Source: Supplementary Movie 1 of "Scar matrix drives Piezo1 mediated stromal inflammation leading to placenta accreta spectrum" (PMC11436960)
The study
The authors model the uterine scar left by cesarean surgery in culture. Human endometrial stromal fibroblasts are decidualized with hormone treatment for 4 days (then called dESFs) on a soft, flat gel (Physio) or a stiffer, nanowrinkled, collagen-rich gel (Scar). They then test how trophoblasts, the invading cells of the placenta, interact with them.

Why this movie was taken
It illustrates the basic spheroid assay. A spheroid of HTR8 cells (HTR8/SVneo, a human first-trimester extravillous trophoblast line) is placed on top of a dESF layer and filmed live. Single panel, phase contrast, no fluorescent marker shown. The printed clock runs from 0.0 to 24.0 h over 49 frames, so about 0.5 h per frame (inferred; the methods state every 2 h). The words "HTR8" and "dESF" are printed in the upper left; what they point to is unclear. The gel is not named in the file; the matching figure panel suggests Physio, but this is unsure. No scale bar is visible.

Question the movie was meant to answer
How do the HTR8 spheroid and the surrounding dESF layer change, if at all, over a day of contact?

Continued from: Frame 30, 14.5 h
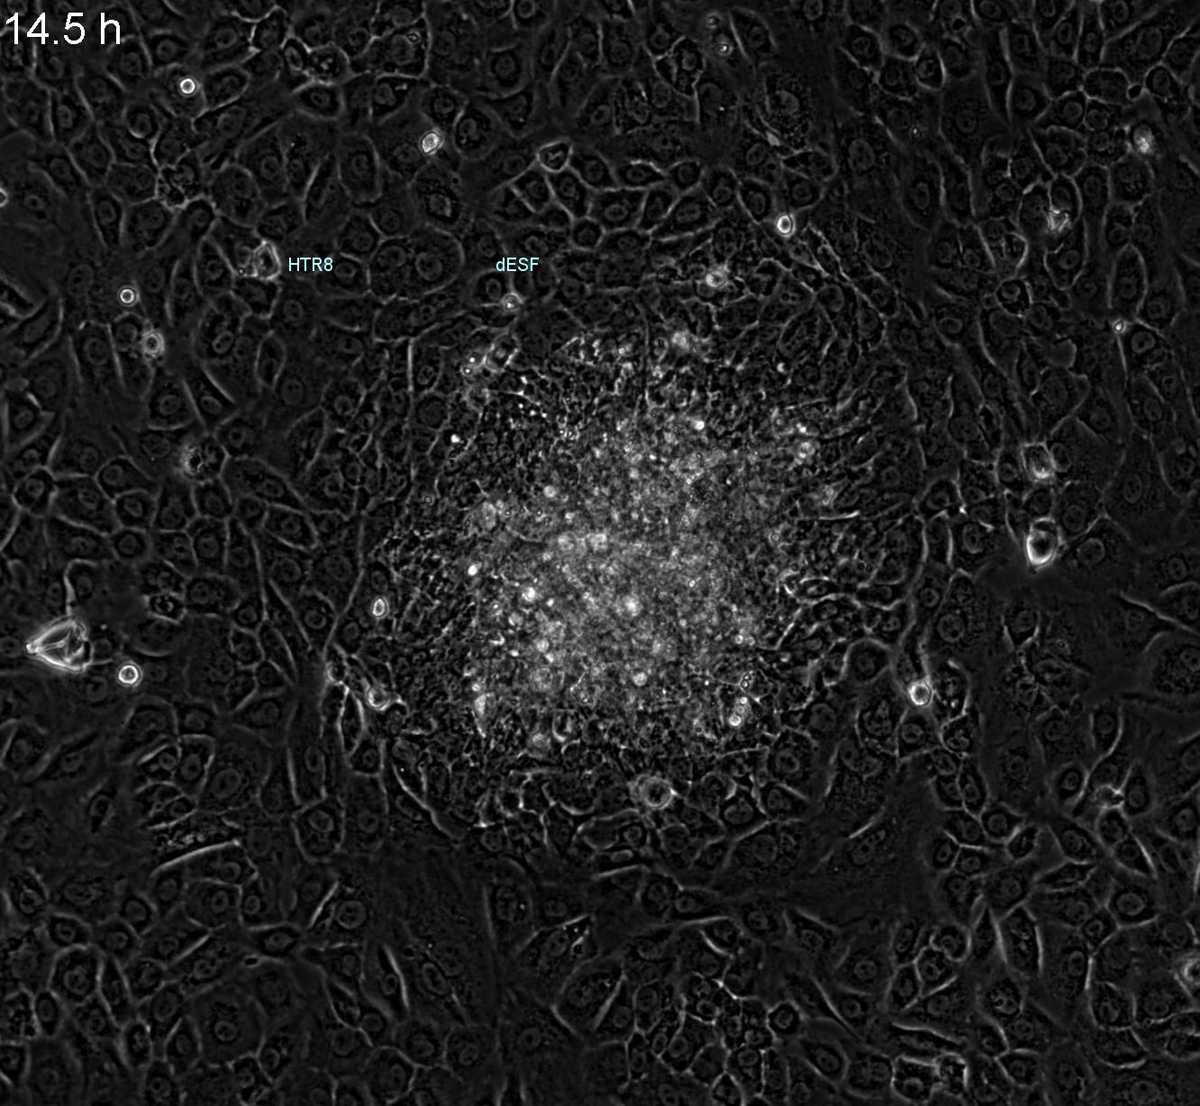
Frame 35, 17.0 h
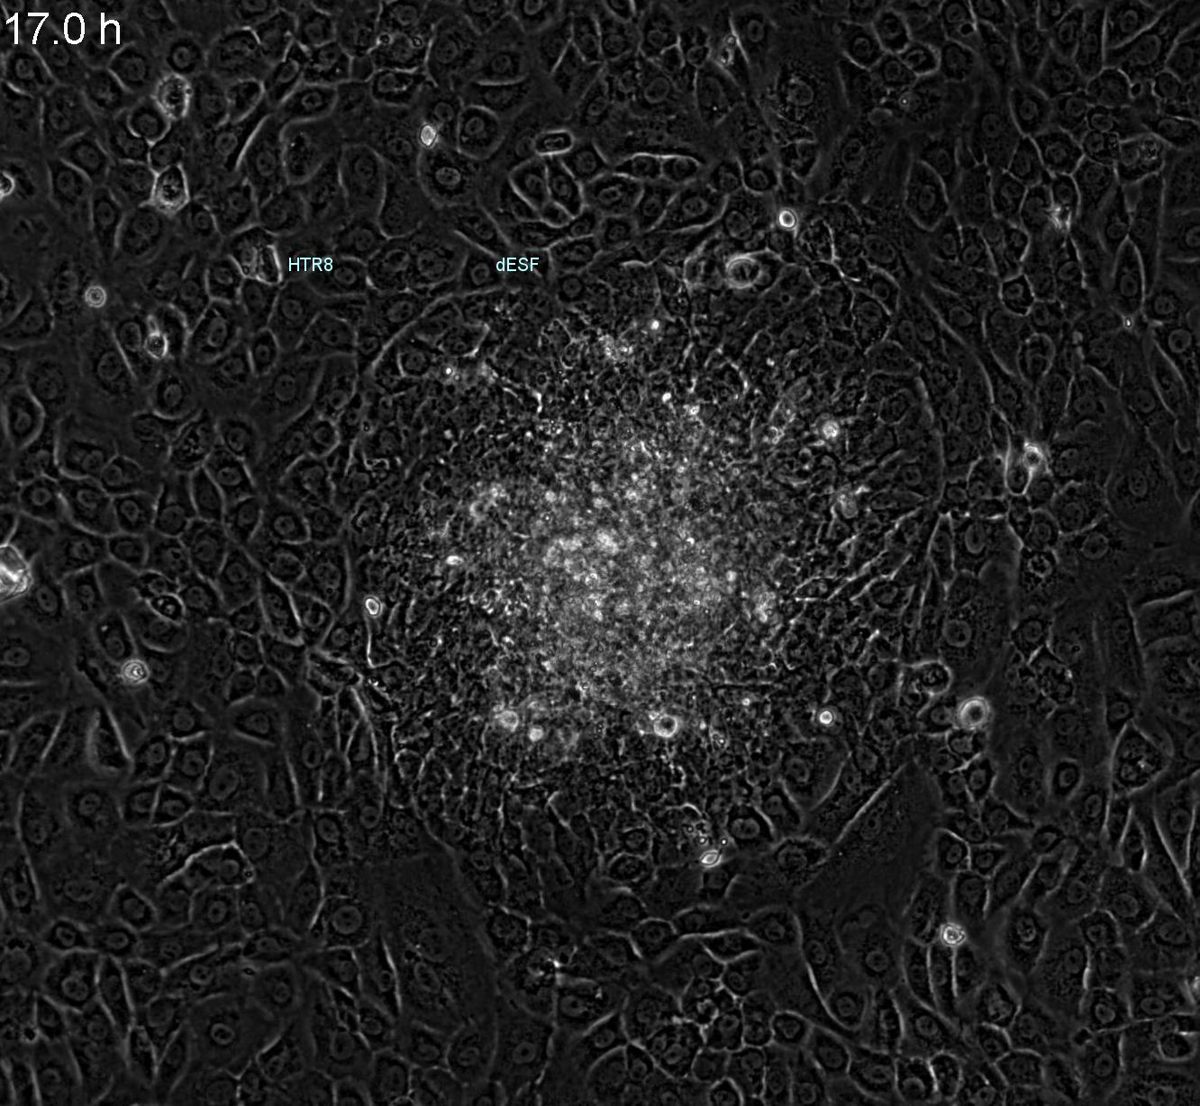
The trophoblasts keep feeding the sheet at the mound's expense: the thick core contracts and dims while the belt of small cells widens, especially on the right. There, slender cells become clearly aligned by 16.5–17.0 h, pointing outward from the core to the rim. Such radial alignment probably reflects cells pulling on the substrate and on one another as they migrate, though compression could also orient them.

Around the belt, elongated cells now trace a more complete ring, with a long curved border clearest at the upper left and right. Radial cells inside and circumferential cells outside suggest two populations meeting at a boundary. The ring and the layer just outside it shift outward on all sides, most below and least on the left and right, which favours displacement of the host layer. Trophoblasts could still lie above or below some stromal cells.

The large round cell below the mound was dividing: it looks cleft at 15.0 h and is no longer round by 15.5 h. On the right flank, one touching pair at 15.0 h and another at 16.0 h each disappear within half an hour, consistent with two more divisions. Migration still explains most of the spread.

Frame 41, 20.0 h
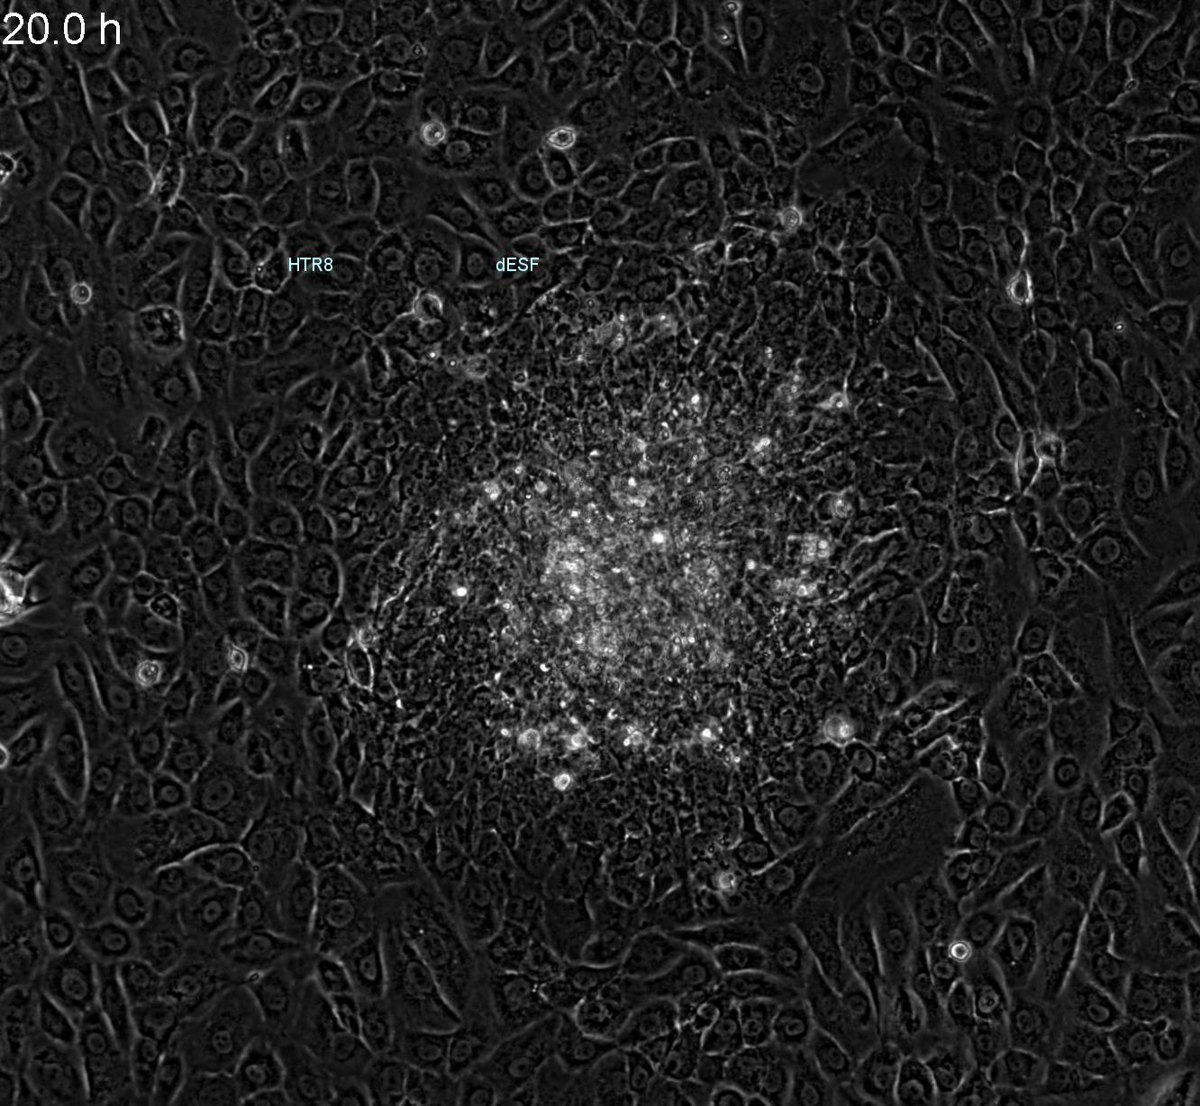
The trophoblasts keep converting the mound into sheet, now most visibly underneath it: fine, crowded cells lie below the core in roughly radial files, and the belt reaches farther outward. The core shrinks modestly and becomes patchier, with bright round cells lining its lower edge. One below that edge stays round from 18.0 to 20.0 h, longer than its dividing neighbours, so it may be dying or poorly attached.

Division is frequent around the rim. The large round cell above becomes a pair by 17.5 h and flattens by 18.0 h; another rounds below at 17.5 h, doubles at 18.0 h and is gone by 18.5 h. The lower one arose from a large, flat cell outside the belt, so stromal cells may be dividing too. Migration remains the likelier main driver, but proliferation now seems a larger contributor than before.

The host layer shifts outward all round by roughly a quarter to nearly half a cell width, including a broad, flat patch at the lower right, and the motion now reaches several cells beyond the belt without a gap opening. This strongly supports displacement and compression. The upper left border blurs among small cells, so local mixing or overgrowth remains possible there.

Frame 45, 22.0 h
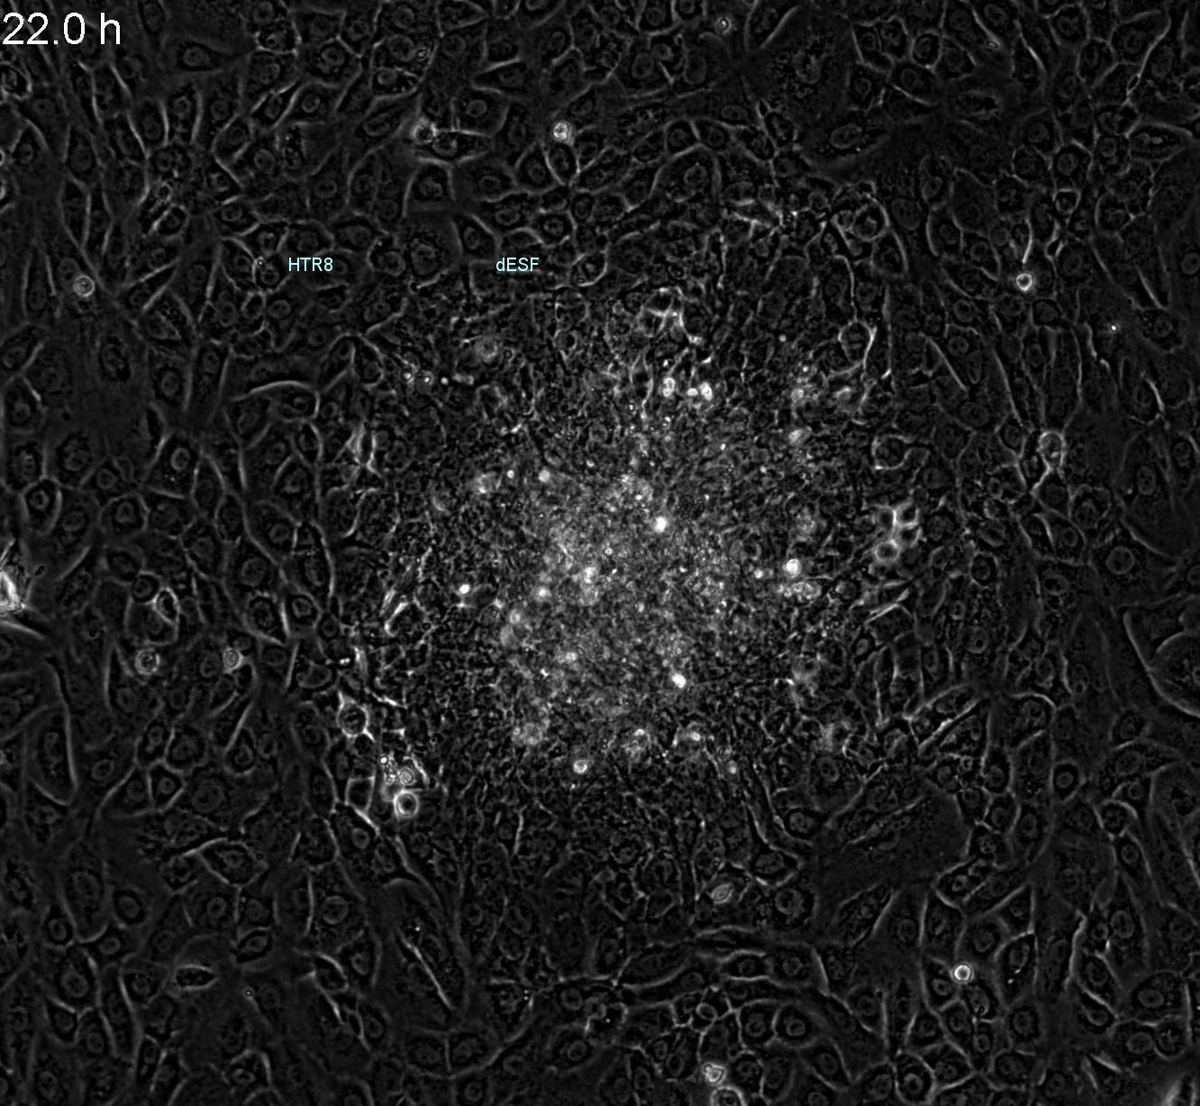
The trophoblasts are close to finishing the change from ball to sheet. The thick centre changes little in overall extent here, but many single bright round cells stand out from its grainy remnant by 22.0 h. The belt's outer edge keeps advancing at about its earlier pace, adding perhaps 5% to its area, with traction probably still drawing piled cells down.

Cells round up around much of the rim. On the left flank, a touching pair is present at 20.5 h and gone by 21.0 h. On the right flank, one cell is round at 21.0 and 21.5 h and looks doubled at 22.0 h; large round cells above and at the upper left at 21.5 h lose that shape by 22.0 h. These fit mitoses, strengthening the case for proliferation alongside migration. At the lower left, a cell stays round from 21.0 h beside a cluster of small vesicles, which suggests blebbing and death nearby.

Host cells just beyond the belt move outward on all sides, by about an eighth to a quarter of a cell width, slowest on the left, and those farther out follow almost as fast. Displacement is slow but general; local overgrowth or mixing cannot be excluded.

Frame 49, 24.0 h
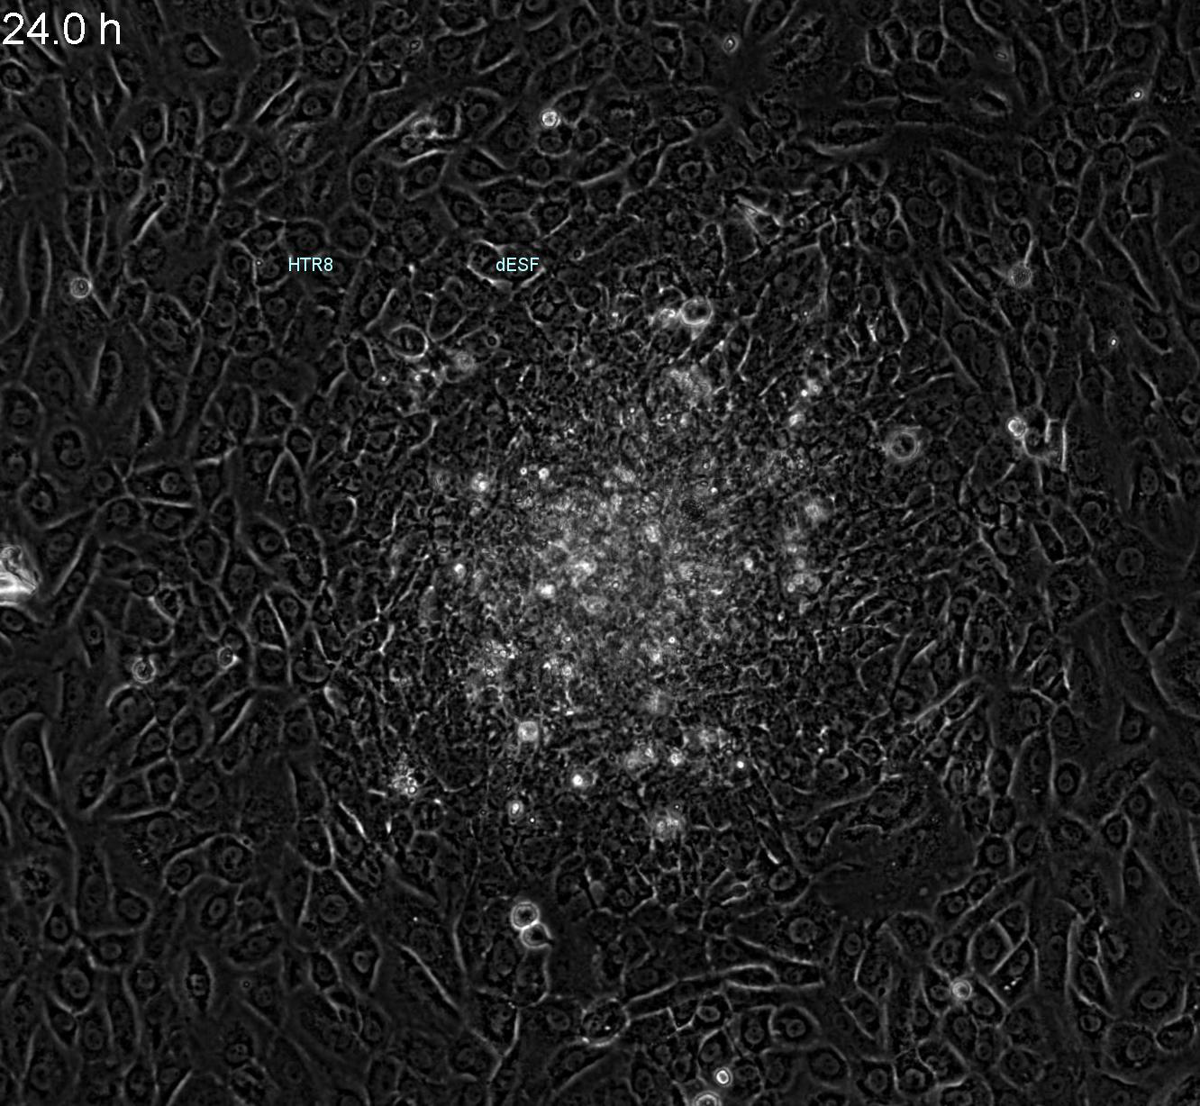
The trophoblasts end the day as a broad sheet around a thin, patchy remnant of the ball. The core loosens further, the outer edge still creeps outward, and the bright, slender cells on the left flank give way to a flatter mesh by 24.0 h, probably as they settle and spread.

Division continues at the rim: below the core, a large cell that is oval at 23.5 h is a touching pair at 24.0 h, and the doubled cell on the right flank is gone by 23.0 h. New round cells above and at the upper right may be entering mitosis. At the lower left, the long-rounded cell also divides: it is a touching pair at 23.0 h and has flattened by 23.5 h, whereas the vesicles beside it persist, supporting death there.

The host layer keeps moving outward on all sides at nearly its earlier pace, and no gap opens. Over the day, the trophoblasts clearly attach and spread and the stromal layer clearly yields, crowding outward ahead of the belt. Phase contrast alone cannot separate pushing from active stromal retreat, or rule out some overgrowth.

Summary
Trophoblast invasion depends on a balance between cohesion within the tissue, grip on the host, and the host's willingness to yield. At 0.0 h the HTR8 trophoblasts form a compact ball on a mostly polygonal stromal layer. By 2.5 h its edge is drawn into corners, probably through integrin adhesion and actomyosin traction. A ragged apron appears on one flank from about 4 h, and by 7.5 h the smooth surface has broken up into a grainy mound. From 10.0 to 20.0 h the mound drains into a widening belt of small, crowded cells, which align radially on the right by 17.0 h while elongated cells curve around the outside. The stromal layer beside the belt starts to move outward by about 5 h, and the motion spreads to cells farther away through the day. Rounded cells that become pairs indicate divisions near the rim, from 6.5 h and more often later, but cell spreading and migration probably drive most of the expansion. After 20.0 h the outer edge still advances at about its earlier pace while the core thins. By 24.0 h only a patchy remnant remains, and the belt is roughly two to three times as wide as the original ball.

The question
The movie answers much of it. It clearly shows the spheroid attaching, flattening and spreading into a sheet: compare 0.0, 7.5, 12.5 and 24.0 h. The stromal layer changes too. Cells next to the trophoblasts line up in arcs by 7.5 h and are carried outward on every side. Between 14.5 and 24.0 h those near the belt typically travel between half a cell width and nearly two, with less movement farther out, and no bare gap opens. Displacement and compression of the host layer are therefore well supported, though the border blurs in places by 20.0 h and local overgrowth or mixing remains possible. Without labels or depth information, the movie cannot separate pushing from active stromal retreat. One spheroid on an unnamed gel also says nothing about Physio versus Scar.

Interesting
First, radially aligned cells lie inside curved ones on the right flank (17.0 h), and outward motion of the layer starts beside the trophoblasts and reaches distant cells hours later. This fits outward pressure on a compressed host layer. In other assays, material released by trophoblasts attracts stromal cells rather than repelling them [PMC3549986], which makes simple retreat less expected. I am confident of the motion, less so of the cell identities and the force. Differently labelled HTR8 and dESF cells, traction-force microscopy and myosin inhibition in each cell type would test it.

Second, the stromal layer remodels far from the spheroid. Open spaces seen at 0.0 h shrink, some by 12.5 h and most between then and 24.0 h, and more cells look elongated at the end. Crowding by the displaced layer could close them, as could stromal spreading, migration, partial loss of decidual shape or a response to secreted signals. I am fairly sure of the closing, less so of the shape change. A dESF-only movie, spheroid-conditioned medium and prolactin or IGFBP1 measurements would help.

Third, rounding and paired cells recur near the rim (6.5 to 24.0 h), while I find no clear pairs in the distant layer. Several dividing cells had been broad, flat cells at or beyond the mound's edge, so some may be stromal, perhaps driven back into the cycle by contact, stretch or trophoblast signals; spread trophoblasts are the alternative. I am confident of the divisions and unsure of their identity, and the thick core hides events. EdU combined with cell-specific labels, and a live caspase reporter for the bright bodies over the core, would test it.

